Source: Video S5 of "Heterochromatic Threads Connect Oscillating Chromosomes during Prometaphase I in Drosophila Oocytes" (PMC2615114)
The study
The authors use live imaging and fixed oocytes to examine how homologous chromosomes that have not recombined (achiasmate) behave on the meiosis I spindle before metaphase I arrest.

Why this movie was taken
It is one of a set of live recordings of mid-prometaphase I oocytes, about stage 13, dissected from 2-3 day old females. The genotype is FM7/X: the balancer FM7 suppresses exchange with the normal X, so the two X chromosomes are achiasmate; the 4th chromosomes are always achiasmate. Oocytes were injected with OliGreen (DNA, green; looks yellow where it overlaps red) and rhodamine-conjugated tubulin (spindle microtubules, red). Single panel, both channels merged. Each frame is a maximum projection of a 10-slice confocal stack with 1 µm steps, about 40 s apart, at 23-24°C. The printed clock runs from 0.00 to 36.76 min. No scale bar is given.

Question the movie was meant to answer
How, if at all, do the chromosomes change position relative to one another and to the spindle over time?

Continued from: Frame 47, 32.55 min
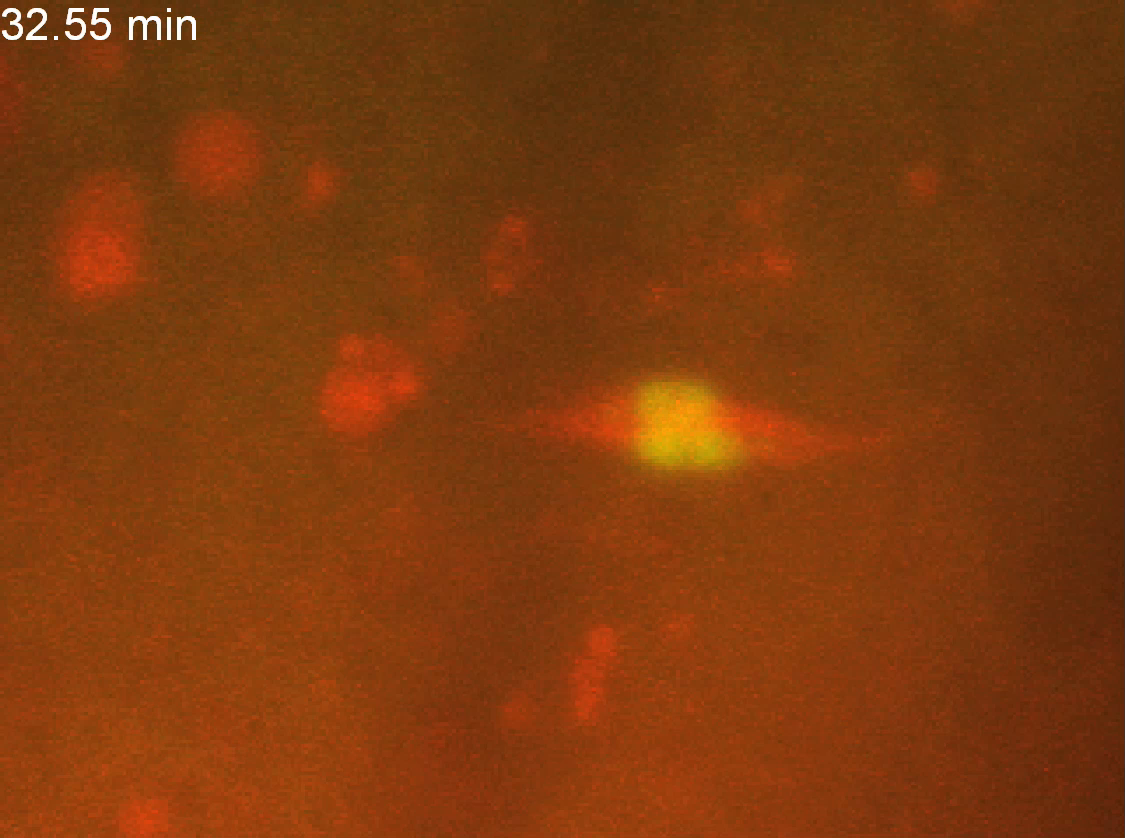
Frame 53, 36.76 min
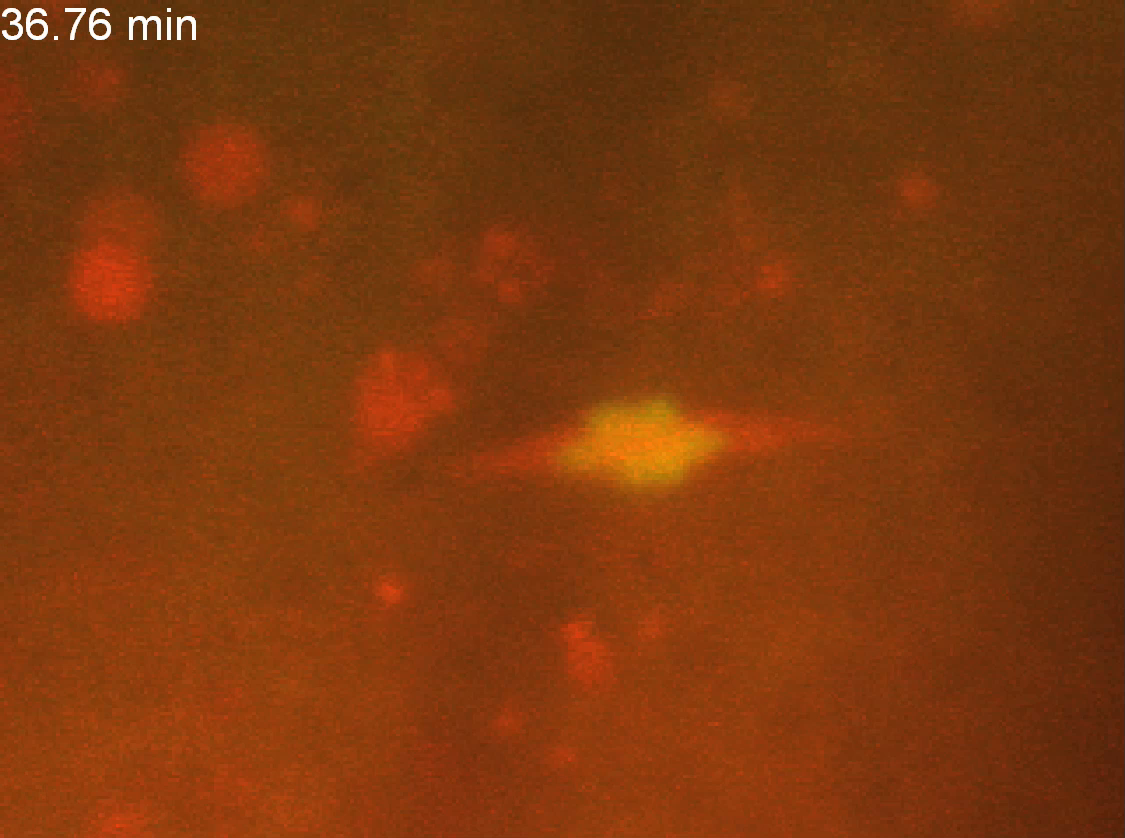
The chromosomes stay together to the end of the recording, but the mass loosens slightly along the spindle. Between 32.55 and about 34.65 min the blocky DNA lengthens by roughly half, drawing out a blunt tip toward each pole; it then holds this lemon-like outline. Spindle length changes little, so a reversed tilt is unlikely to explain all of the lengthening. The two-lobed, flank-to-flank arrangement fades as tubulin overlaps the DNA more evenly, perhaps because microtubules re-bundle around the mass or it rolls about the spindle axis. The spindle also straightens and pivots.

The tiny presumed 4ths stop being separate by about 33.95 min, as the tips reach their positions. The tip on the originally longer arm is several times brighter than the specks were, so it holds more than a 4th. The X's may thus have taken opposite sides of the midzone, one toward each pole, but the tips could also be autosomal and none is identified. Renewed poleward kinetochore pull, restrained by Nod, could draw them out. Fixed-oocyte work describes a lemon-shaped chromosome mass at metaphase I (PMC3154956), so this could be final congression, or just a pause before another excursion. Overall, chromosomes in this oocyte parted and rejoined on both half-spindles, which fits dynamic prometaphase movement rather than early, permanent segregation.

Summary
The Drosophila oocyte keeps an acentrosomal, bipolar spindle while its chromosomes rearrange on it. Crossovers normally lock homologs together against poleward pull; the FM7/X pair and the 4ths lack that lock. In other work, heterochromatin pairing and Nod's push away from the poles help hold such partners.

At 0.00 min the DNA is a bent chain with a lobe in each half-spindle, and a tiny presumed 4th lies separately on the longer arm. The shorter-arm lobe thins at its neck by 4.91 min and stands apart by 5.92 min. With about a quarter of the DNA signal, it is probably both X's together. It nearly regains contact by 12.92 min and is joined by 14.32 min. A larger body then parts less completely on the opposite arm by 17.82 min, nearly rejoins around 19.93 min, parts again, and is back by 27.64 min. The DNA becomes a blocky mass by 32.55 min, flanked by a tiny presumed 4th on each side, then relaxes into a lemon-like outline held to 36.76 min. No large body runs to a pole. Fluctuating kinetochore pull and Nod push probably drive these movements, but no force was measured.

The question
The chromosomes repeatedly change position: they separate along the spindle, rejoin, part on the other half-spindle and finally gather near the middle. The frames at 8.02 and 17.82 min show the two partings, 14.32 and 27.64 min the reunions, and 32.55 to 36.76 min the compact ending. The movie clearly shows reversible movement in this oocyte. It only partly answers how achiasmate homologs behave. DNA content suggests the X's left and returned as a pair, perhaps taking opposite sides of the midzone at the end, but OliGreen does not identify chromosomes, and the 4ths are visible only at times. Projection and tilt limit exact distances and DNA shares. Whether the final gathering is stable, or is metaphase arrest, remains open.

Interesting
1. The body that leaves first holds 26-30% of the DNA signal, and when three bodies are resolved they hold about 36%, 37% and 27%. These shares resemble two large autosomal bivalents and an X pair, so achiasmate X's may move together on one half-spindle and autosomes may shift too. Moderate confidence for the X pair, low for the autosomes, since projection distorts DNA content; label X and autosomal heterochromatin live and measure summed stacks.

2. The longest stretch of joined DNA comes last, ending lemon-shaped. Prometaphase separation may thus precede congression rather than lead directly to segregation. Moderate confidence in the sequence, low in the stage; record longer, compare chiasmate X/X and *nod* oocytes, and use X and 4th FISH on staged oocytes.

3. One tiny speck is seen early, on the longer arm, but by 31.85 to 32.55 min one flanks the mass on each side. The 4ths may settle on opposite arms while the larger chromosomes congress. Low to moderate confidence, because the specks are faint and the second could have been hidden earlier; track tagged 4ths and image a thread marker such as phospho-histone H3 in fixed oocytes.

